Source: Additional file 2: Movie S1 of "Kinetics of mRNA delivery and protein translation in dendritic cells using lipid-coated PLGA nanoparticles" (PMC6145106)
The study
The authors make PLGA nanoparticles coated with the cationic lipid DOTMA, or with chitosan for comparison, load mRNA encoding mCherry onto their surface, and test particle uptake and reporter expression in cultured cells.

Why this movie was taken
To follow particles and reporter together in the same living cells. DC2.4 cells (a mouse bone-marrow-derived dendritic cell line) received lipid-coated particles carrying mCherry mRNA (mRNA:particle weight ratio 1:30) in HBSS buffer at 37 °C and 5% CO2; imaging began immediately after the particles were applied. Single panel, confocal overlay: grey is bright field; green is fluoresceinamine coupled to the PLGA, marking particles; red is mCherry protein made from the delivered mRNA. 25x water objective, about one image every 3 min; the printed clock runs from 0 to about 4 h 16 min. Four focal planes were recorded; how they are combined in this file is not stated. Scale bar 100 µm.

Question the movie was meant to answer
How do the green and red signals change over time, where are they relative to the cells, and do individual cells differ?

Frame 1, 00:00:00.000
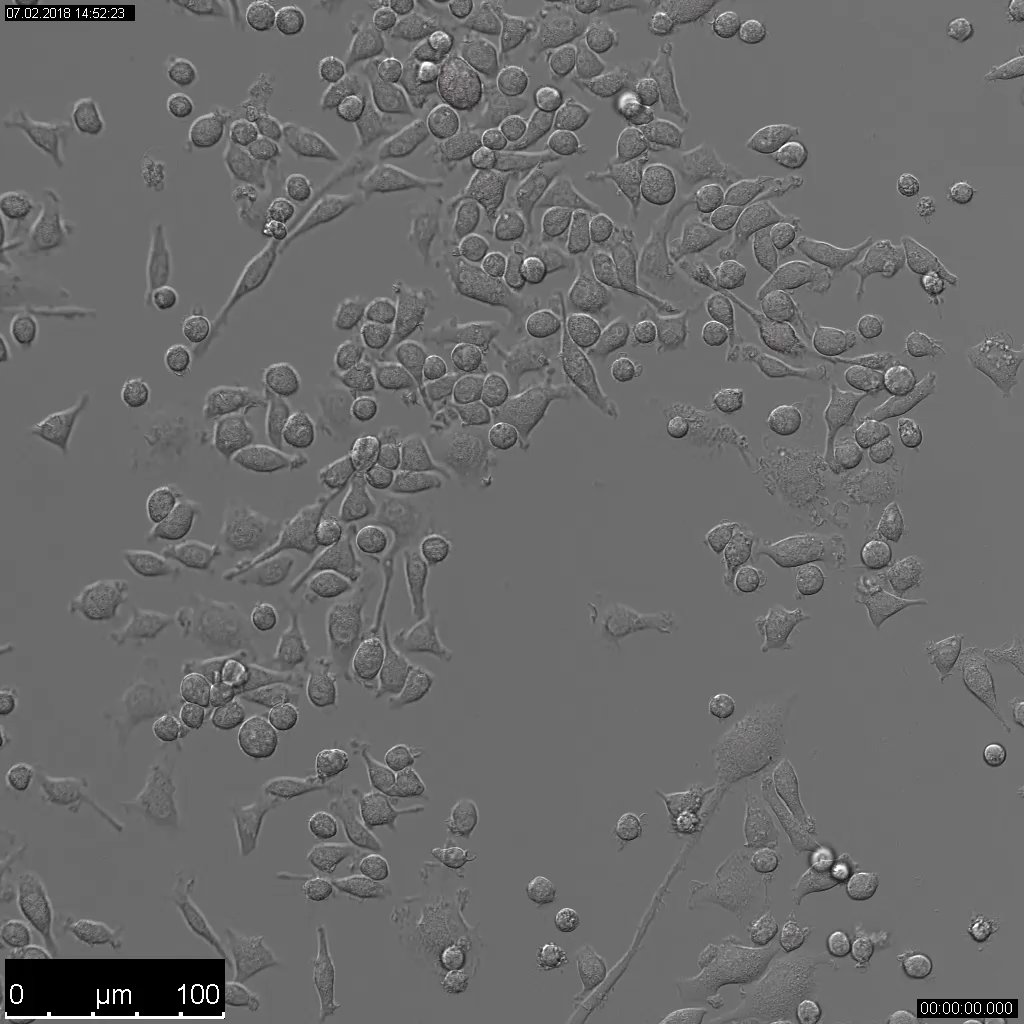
These DC2.4 dendritic cells are about to meet mRNA carried on the surface of lipid-coated PLGA particles. Dendritic cells sample their surroundings by endocytosis and macropinocytosis, and the cationic DOTMA coat should help particles stick to their negatively charged surface. Most internalised cargo normally passes toward degradative endolysosomes, so the mRNA must escape into the cytosol intact before ribosomes can translate it. mCherry must then fold and mature before it glows. The particle label therefore reports where the PLGA is, while mCherry reports the end of the whole chain, with a built-in delay.

At time zero the cells show no clear particle signal and no convincing mCherry, giving a near-blank baseline; one large, granular cell in the dense upper cluster may carry a faint tint, too weak to interpret and possibly autofluorescence. The population is already mixed. Many cells are rounded, singly or in clusters, others are spindle-shaped with long processes, and a few are spread so thin that they barely stand out in bright field. Most have smooth, intact outlines, but a few small, rough, granular bodies are probably dying cells or debris. These differences in adhesion, size and health could later contribute to unequal uptake or expression.

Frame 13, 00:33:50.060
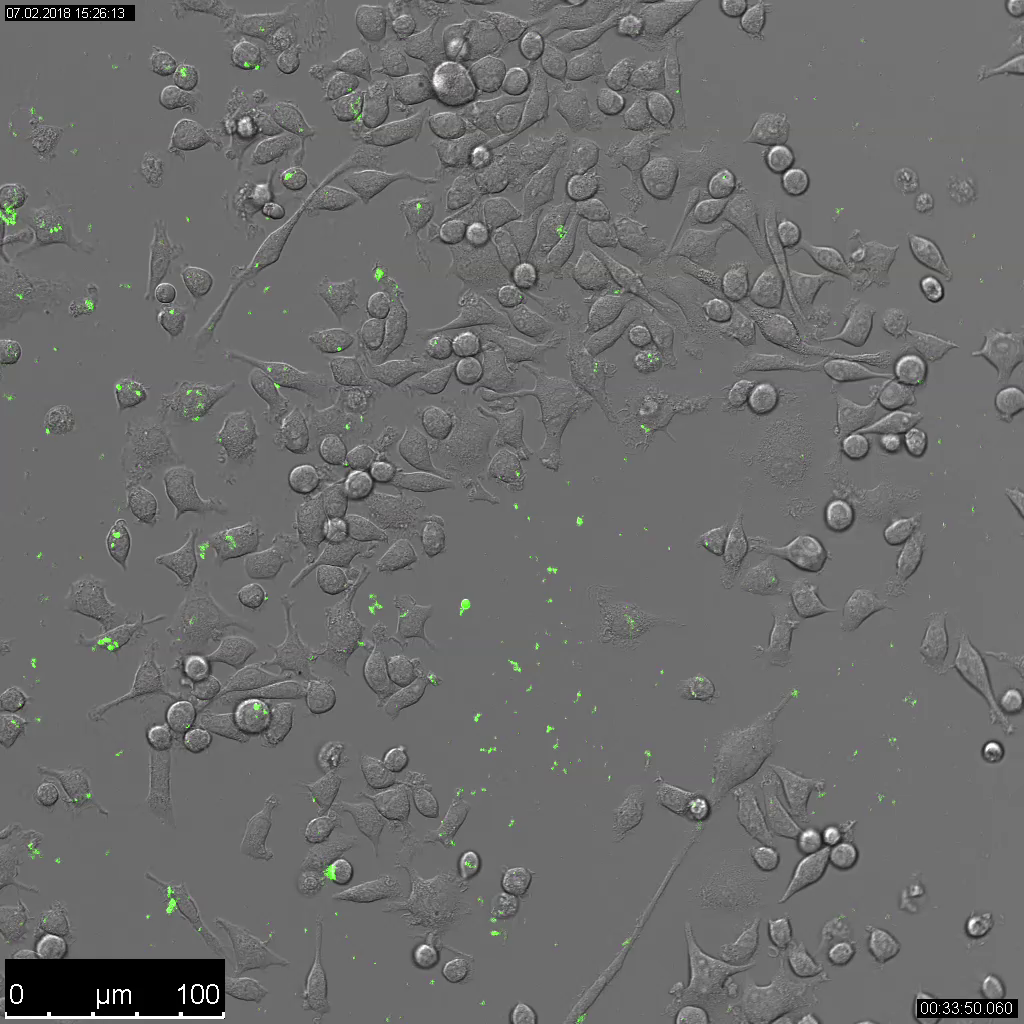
The particles have now reached the DC2.4 cells, and the system is in its delivery and binding phase. The particle label is still absent at about 6 min, first appears as isolated specks by about 8 min, is sparse on cells and substrate by 11-14 min, then becomes widespread over the next 20 min. This lag probably reflects particles settling and clumping, since single nanoparticles would be hard to see. Many specks also lie on cell-free substrate, so arrival itself is not cell-selective.

Some cells carry several puncta within their outlines or a large clump at one edge, while many neighbours, especially in the crowded upper cluster, show little or none. Chance encounter, exposed surface and endocytic activity could all contribute. This overlay cannot separate bound from internalised particles.

No cell shows convincing mCherry, as expected if escape, translation and maturation are still under way. The faint tint in the large upper cell has not developed into a signal, so it was not early expression. Several initially rounded cells have flattened and spread, so much of the population remains active.

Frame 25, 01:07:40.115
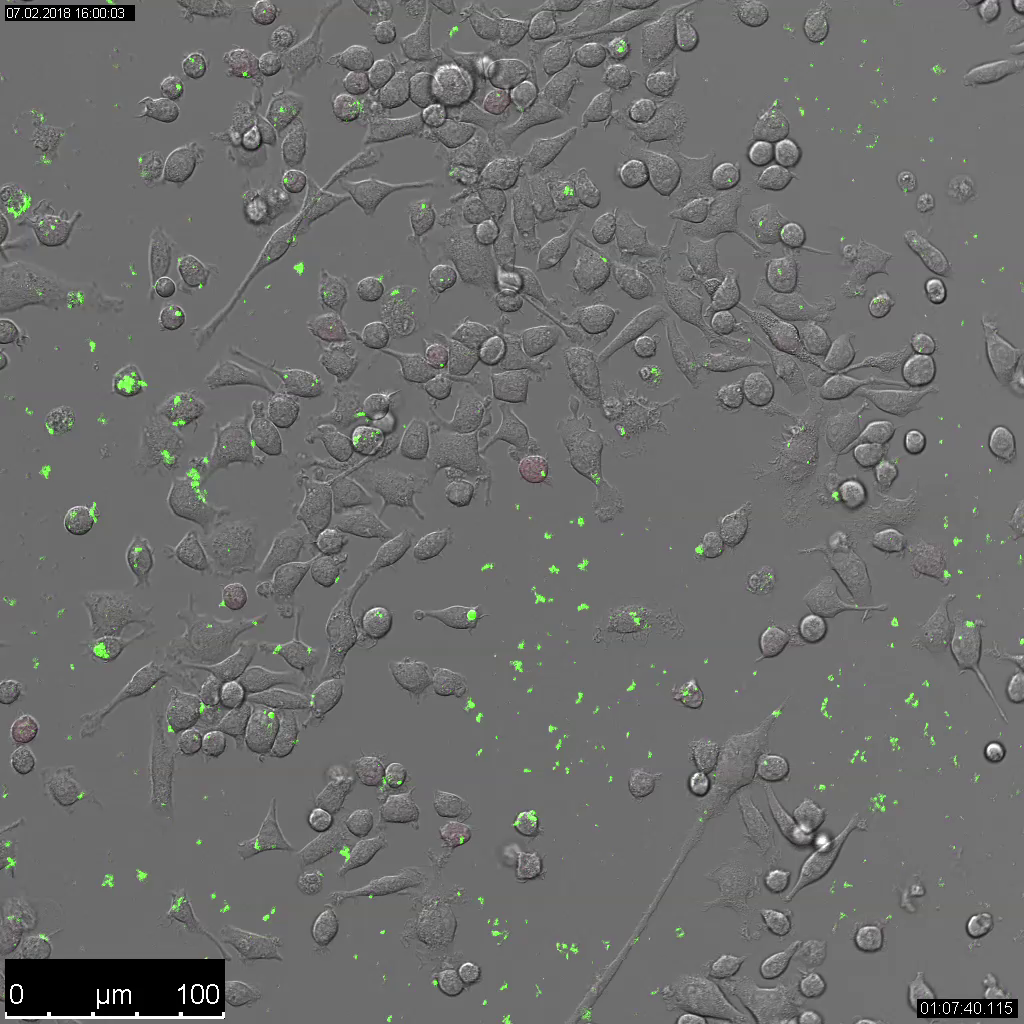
The first DC2.4 cells are now making detectable mCherry, so some mRNA has escaped into the cytosol, been translated and yielded mature protein within about an hour. One rounded cell beside the central group is faintly positive by about 50 min and stays so; roughly ten scattered cells now show weak signal. It is spread through the cell body, as expected for free cytosolic protein, rather than confined to particle puncta. Its absence at baseline and persistence argue against fixed autofluorescence, though a stress contribution in rounded cells remains possible. Rounding also stacks more cytoplasm in the light path, which may make these cells detectable first.

Particle load does not predict expression: several positive cells carry only small specks, while some heavily loaded neighbours remain dark. Escape and translation therefore probably limit output.

Cells also gather particles actively: one reaches a large clump on bare substrate and now holds it at one end, though internalisation is unproven.

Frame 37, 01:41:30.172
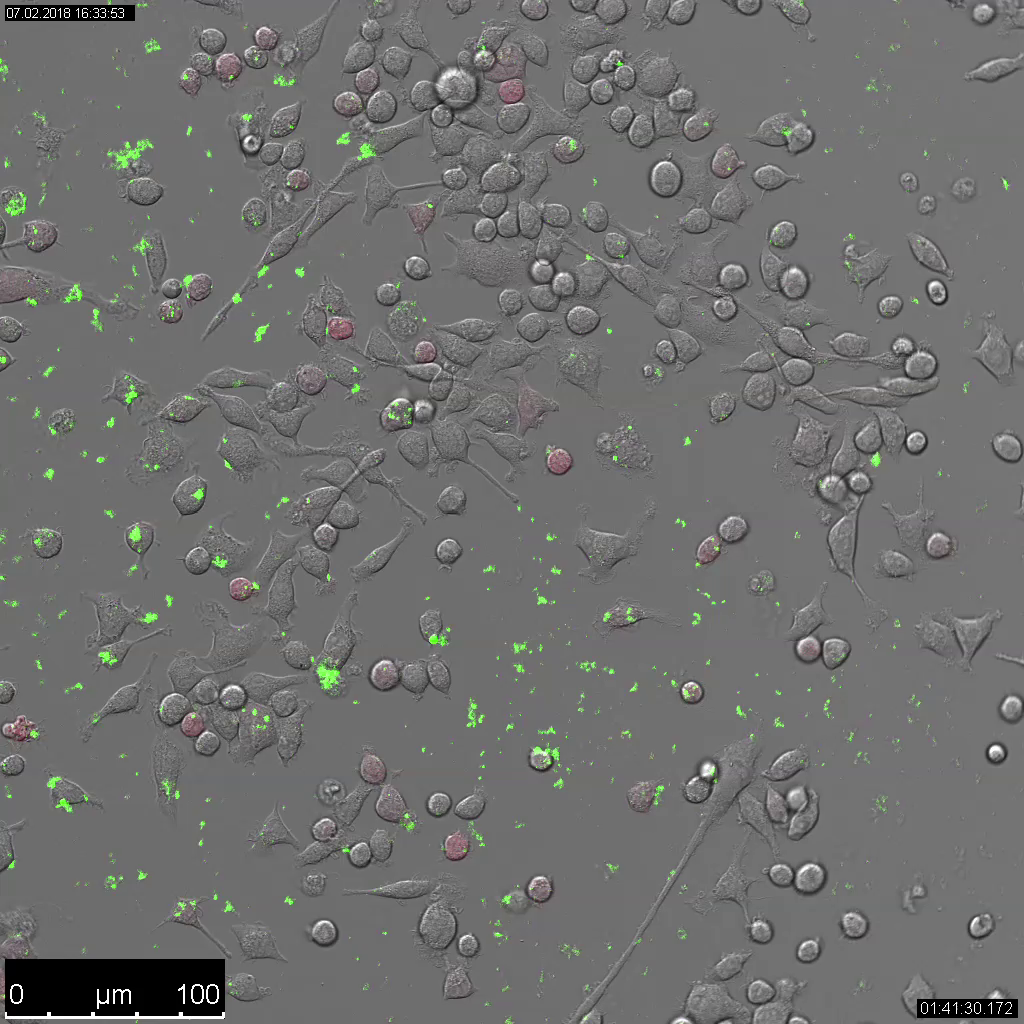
DC2.4 cells are now building up mCherry faster than they lose it: the earliest positive cells, including the rounded one beside the central group, have brightened gradually, and about thirty cells now show signal instead of about ten. Translation is therefore probably continuing, though proteins made earlier and still maturing would also add fluorescence. Onset is staggered: a rounded cell near the lower-left cluster, dark at the start, becomes faintly positive only around 1 h 35 min. Cells probably differ in when and how much mRNA reaches their cytosol.

A few spread or angular cells are now weakly positive too, so expression is not limited to rounded, possibly stressed cells. One positive cell at the margin has become lobed, perhaps from blebbing.

Particles are still arriving. A large aggregate appears on one cell around 1 h 25 min and stays, yet this cell remains dark, as does the earlier clump-holding cell. Binding alone clearly does not ensure prompt expression; the late arrival may simply need more time.

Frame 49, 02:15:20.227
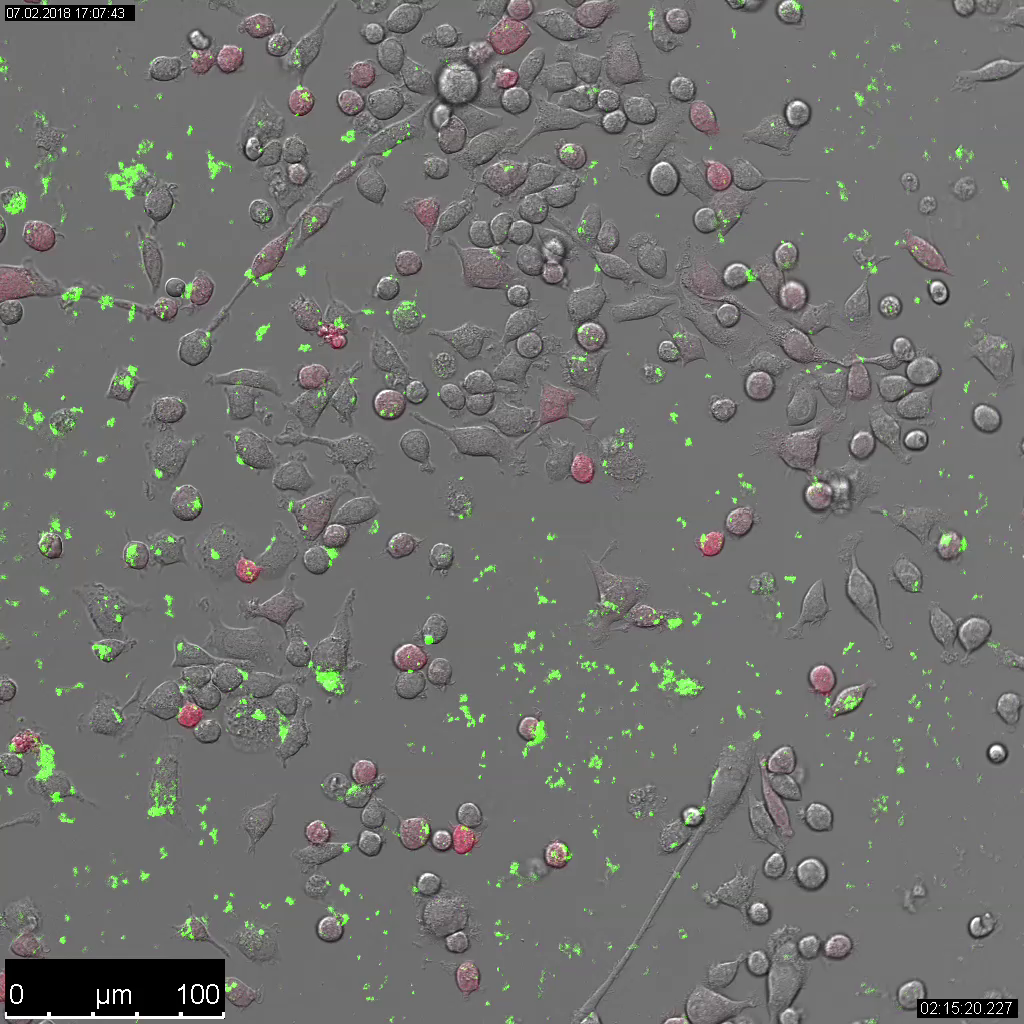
DC2.4 cells are still accumulating mCherry, and the responding fraction is growing: the rounded cell beside the central group and several others already positive have brightened steadily, and roughly fifty or more cells now show signal. Spindle-shaped, angular and broadly spread cells have also become clearly positive. Their intact, adherent form argues against rounding or stress-related autofluorescence as the main source of signal.

One particle-studded round cell left of the central group, dark at 1 h 41 min, turns faintly positive by about 2 h 4 min, so some loaded cells were only delayed. The cell bearing the large aggregate near the lower-left cluster nevertheless remains essentially dark, so particle load still predicts output poorly. Slow or rare endosomal escape is a likely reason.

One smooth, expressing cell contacting a particle clump becomes lobed all over by about 1 h 55 min, then separates into a cluster of blebs by 2 h 4 min, probably apoptosis. Its blebs keep their mCherry, so their membranes are not yet grossly leaky. Particle toxicity, imaging stress or background death could explain it; most expressing cells remain intact.

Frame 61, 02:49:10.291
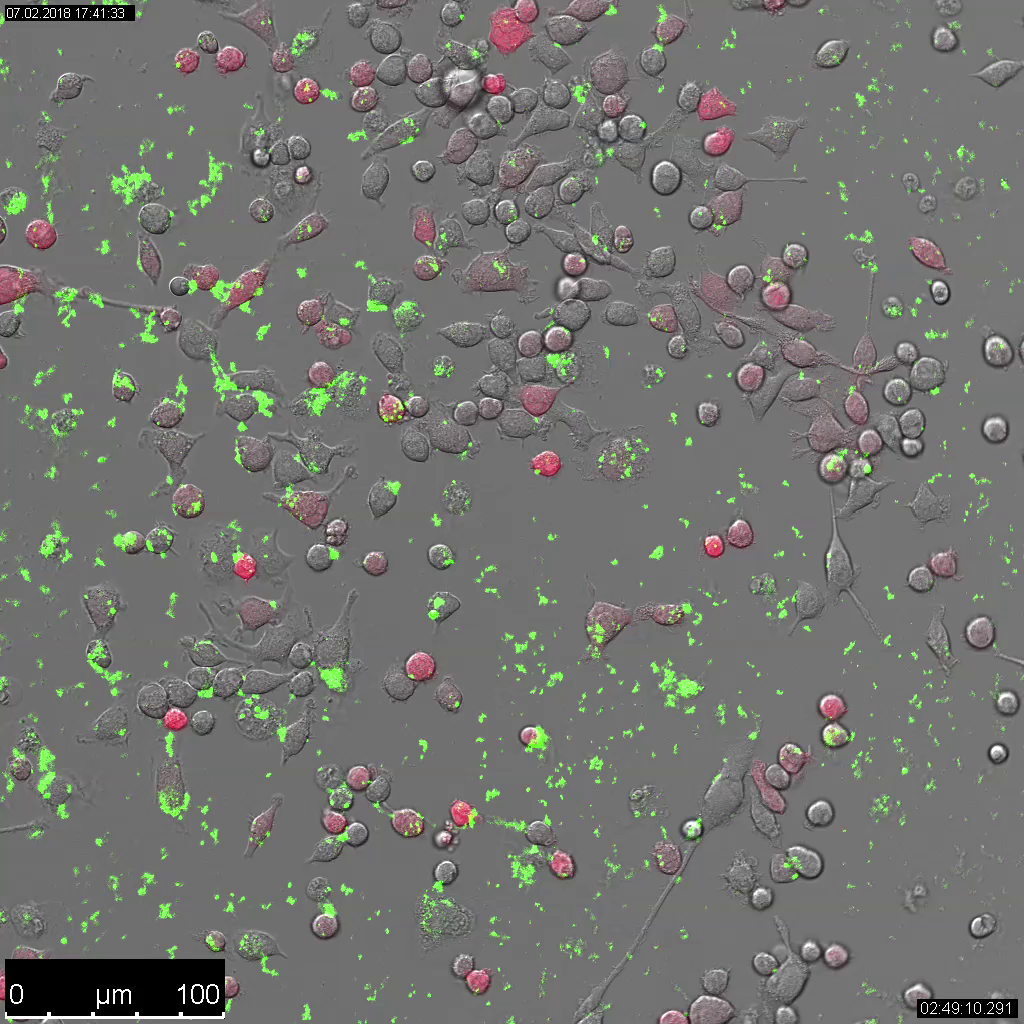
DC2.4 cells are still producing mCherry faster than they lose it, with no plateau yet. A broadly spread cell at the upper edge brightens strongly without rounding, so thicker cytoplasm cannot explain its gain. The angular cell and particle-studded round cell left of the central group also become clearly positive, consistent with continued translation plus maturation of earlier protein.

Cells and substrate keep acquiring particles, and the labelled area of the field grows by roughly half since 2 h 15 min. A compact clump appears on the left central group by about 2 h 18 min and breaks into smaller patches across a spread cell by 2 h 27 min; these patches then grow as more particles join until 2 h 49 min. Membrane and cytoskeletal movement probably disperses the clump, though uptake remains unproven. That cell and the aggregate-bearing cell near the lower-left cluster stay essentially dark, again pointing to a block after binding.

The cell that broke into blebs draws back into a compact, bright body and keeps its mCherry until about 2 h 46 min. Some 3 min later it is a broader cluster of pale, rounded blisters. Membrane rupture releasing cytosolic mCherry is the likelier explanation, since a respreading cell should form a flat sheet rather than blisters.

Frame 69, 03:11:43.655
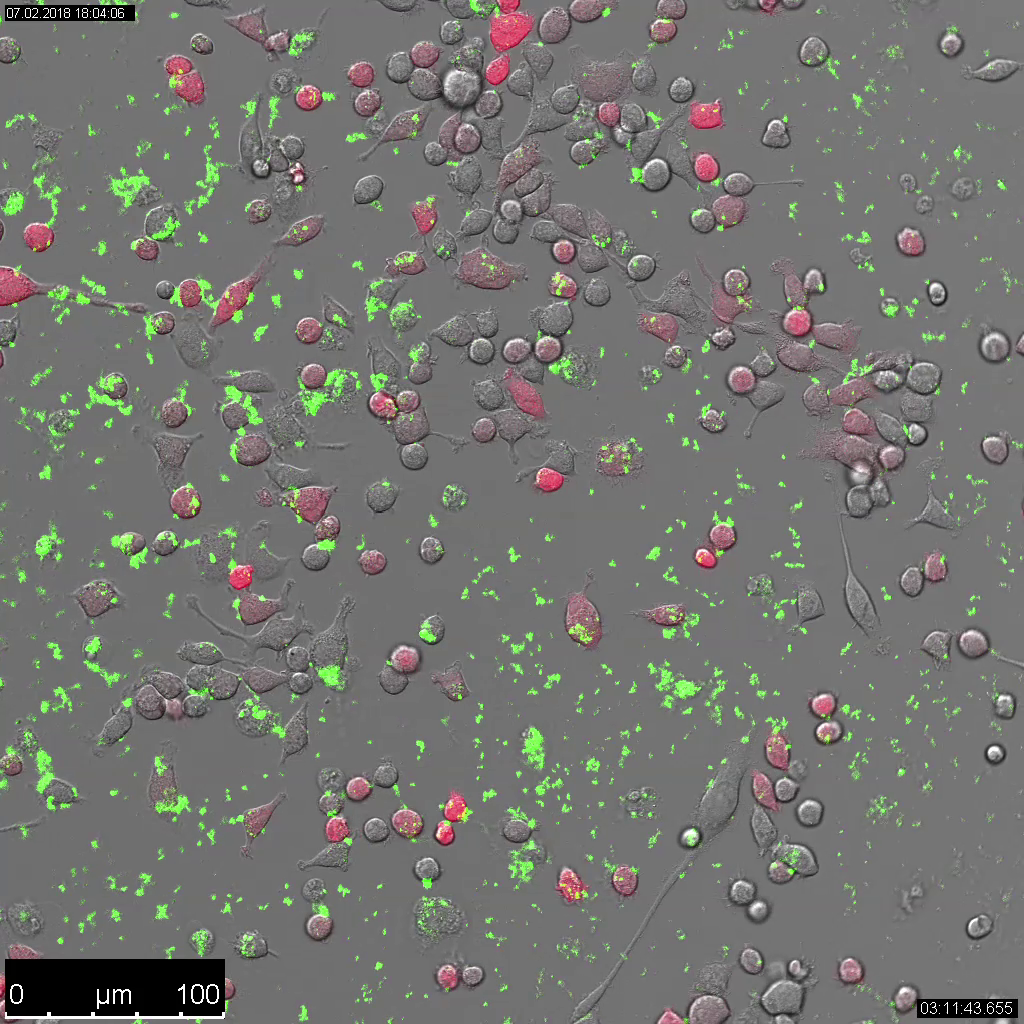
DC2.4 cells are still adding mCherry, and weak responders keep strengthening. A round cell with particle clumps on its edge, nearly dark at 2 h 15 min and only faint at 2 h 49 min, is now clearly positive, while an angular cell above the lower-left cluster and the angular cell left of the central group have brightened further. Ongoing translation plus maturation of older protein fits this gradual rise. The aggregate-bearing cell near the lower-left cluster still shows little or no mCherry, so delivery past the membrane remains uneven.

Loss is faster than gain. By 2 h 52 min the blistered cell of the central group is a granular, mCherry-free remnant, which confirms rupture. A compact positive cell stuck to a clump on open substrate keeps its signal until 3 h and is a small, mCherry-free remnant beside the particles 3 min later, again consistent with lysis.

Another sudden dimming looks different. The brightest cell of the lower-left cluster holds its signal until about 3 h 3 min, then by 3 h 6 min is pale and blurred but leaves no granular remnant; lifting out of focus is therefore more plausible than rupture. A nearby rounded positive cell also becomes haloed, probably lifting.

Surviving expressing cells stay dynamic: one in the central group elongates while remaining bright, and a spindle-shaped cell at the right rounds up.

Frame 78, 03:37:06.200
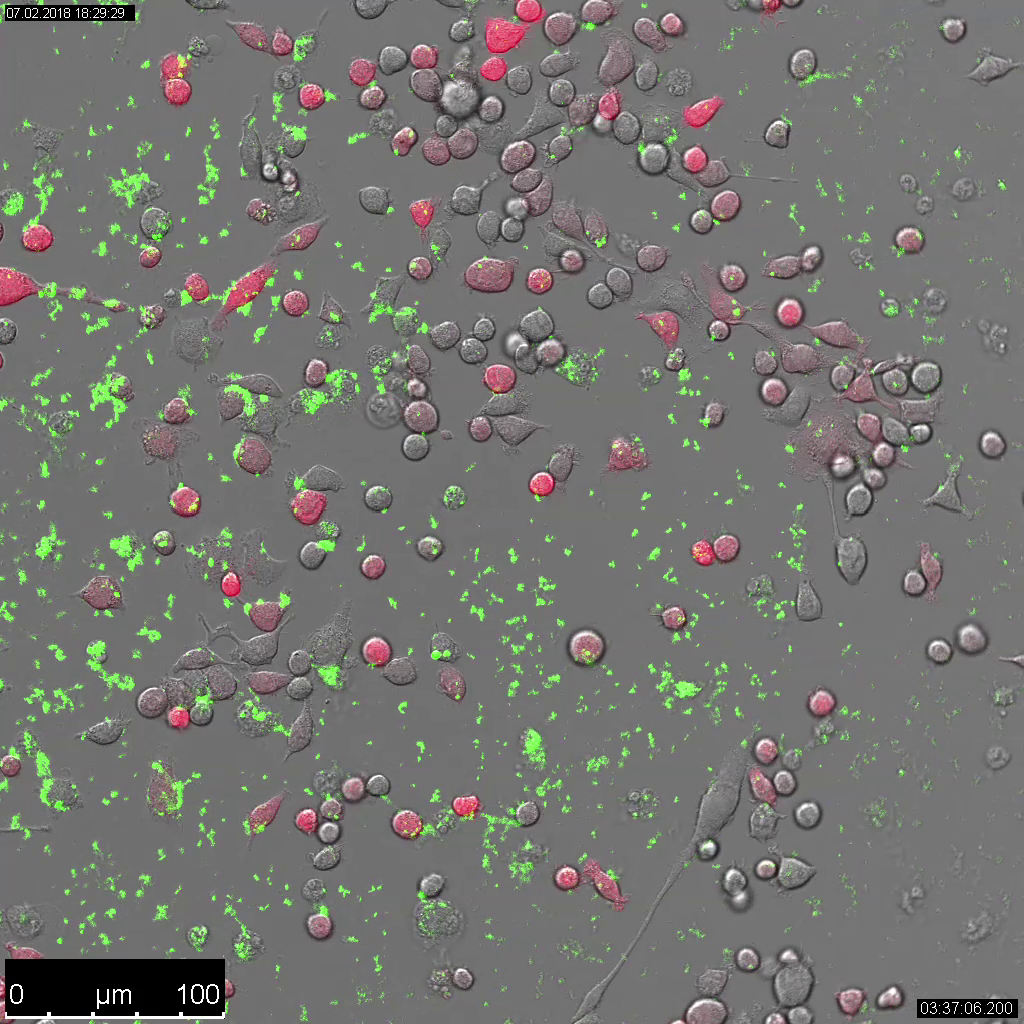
Two different causes of sudden mCherry loss now separate. The lower-left cluster cell that had paled is bright again by about 3 h 20 min, and the haloed rounded cell nearby returns closer to focus, clearly positive, by 3 h 34 min. Both had kept their protein and only moved in depth.

Other cells do lose it. A bright, rounded, particle-bearing cell beside the left central group stays strongly positive until 3 h 34 min, then becomes a swollen, translucent ghost without mCherry about 3 min later. Another positive cell, below the angular cell left of the central group, keeps its signal until 3 h 26 min and turns into a granular, particle-coated remnant within the next 3-6 min. Membrane rupture and cytosolic leakage fit both; the trigger is unknown.

Surviving DC2.4 cells keep accumulating reporter, including a particle-studded spread cell right of the central group. One tapered positive cell rounds up by 3 h 23 min, either entering mitosis or detaching. The large-aggregate bearer near the lower-left cluster remains essentially dark.

